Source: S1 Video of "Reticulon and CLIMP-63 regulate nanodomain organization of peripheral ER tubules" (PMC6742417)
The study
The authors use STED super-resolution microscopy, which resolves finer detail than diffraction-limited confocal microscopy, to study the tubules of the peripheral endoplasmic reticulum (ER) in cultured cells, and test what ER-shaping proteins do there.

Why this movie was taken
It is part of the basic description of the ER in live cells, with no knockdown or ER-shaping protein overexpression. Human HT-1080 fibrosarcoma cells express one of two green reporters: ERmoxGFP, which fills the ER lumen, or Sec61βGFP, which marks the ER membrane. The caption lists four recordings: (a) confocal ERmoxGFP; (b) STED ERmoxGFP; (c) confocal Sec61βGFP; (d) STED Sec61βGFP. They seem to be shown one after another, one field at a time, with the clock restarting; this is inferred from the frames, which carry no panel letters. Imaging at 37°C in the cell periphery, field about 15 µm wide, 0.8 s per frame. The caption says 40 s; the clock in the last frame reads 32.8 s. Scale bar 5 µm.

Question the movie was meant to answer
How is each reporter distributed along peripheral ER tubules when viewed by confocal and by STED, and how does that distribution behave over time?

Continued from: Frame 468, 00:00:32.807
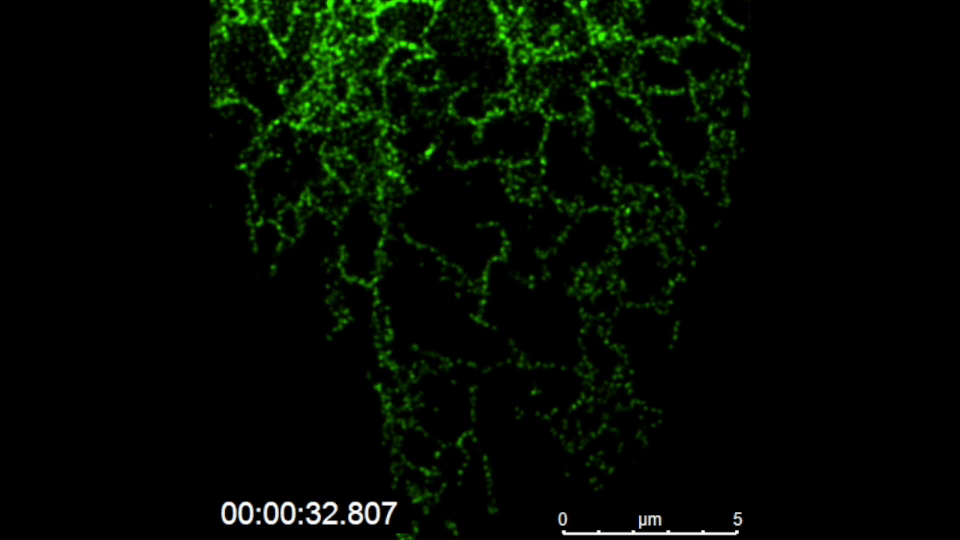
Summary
The ER is one continuous membrane around a shared lumen, and in all four recorded cells its tubules rewire within seconds. In the confocal ERmoxGFP cell, a loose-ended tubule touches its partner by 2 s, parts at 3.5 s and is joined again by 5 s; a straight tubule then advances at about 0.75 µm/s and crosses an older one by 22 s. In the STED ERmoxGFP cell, a ring fills into a dense patch by 3 s as a neighbouring tubule withdraws, and a bridge gaps at 20 s but is continuous again by 24–26 s. In the confocal Sec61βGFP cell, a bridge forms by 1.7 s, has parted at 6 s and is rejoined at 6.9 s; long straight tubules cross open space between 11 and 24 s, a junction slides between 24 and 27 s, and an inner cluster opens into polygons by 33 s. In the STED Sec61βGFP cell, two tubules meeting in a V zip together at 17–21 s. Atlastin-driven fusion and pulling along microtubules, known from other work, would explain these changes, but neither is labelled, and some may be focus changes.

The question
The movie answers this partly. By confocal, both reporters look mostly continuous along tubules, with uneven brightness (0 s in the first and third recordings; 32.8 s in the third). By STED, lumen and membrane both break into puncta a few tenths of a micrometre apart, about 0.3–0.4 µm for lumen along one long tubule (0 s in the second recording; 32.8 s in the fourth). Beading lasts throughout both STED recordings while tubules rearrange. Along the steadiest lumen-filled tubule, bead positions match from one second to the next no better than chance, so the pattern persists but those beads do not hold their sites for a second. Fast-moving swellings or content, and sparse photons, could each explain that; one-second frames cannot separate them. Membrane beads were not followed, and separate cells cannot show whether lumenal and membrane beads coincide.

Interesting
1. Contacts between tubules can be provisional: the ERmoxGFP contact parts at 3.5 s and returns within about a second, and the Sec61βGFP bridge is parted at 6 s and rejoined at 6.9 s. Tethering may precede successful fusion. I am moderately sure, since it appears with both reporters, but focus could mimic a break. Fast volumetric imaging with tagged atlastin, and lumenal photobleaching across new contacts, would separate tethering from fusion.

2. Dense patches and open tubules seem to interconvert: the STED ERmoxGFP ring, already faintly punctate inside, fills by 3 s as a free tubule shortens into it, and the confocal Sec61βGFP cluster opens by 31–33 s. Cells may store membrane in compact reserves and spend it on tubules. Confidence is low to moderate. Three-dimensional super-resolution with sheet and tubule markers, measuring local membrane amount, would test this.

3. Two long tubules run almost parallel, one tip advancing about 0.9 µm/s (17–23 s, confocal Sec61βGFP) along nearly the line of an attempt that had failed by 15 s. A lasting microtubule track could guide them; kinesin-1 sliding is the main ER motility in cultured cells (PMC7090928). I am fairly sure of the alignment and retry, less sure of the cause. Co-imaging microtubules, then inhibiting kinesin-1 or depolymerising microtubules, would test it.

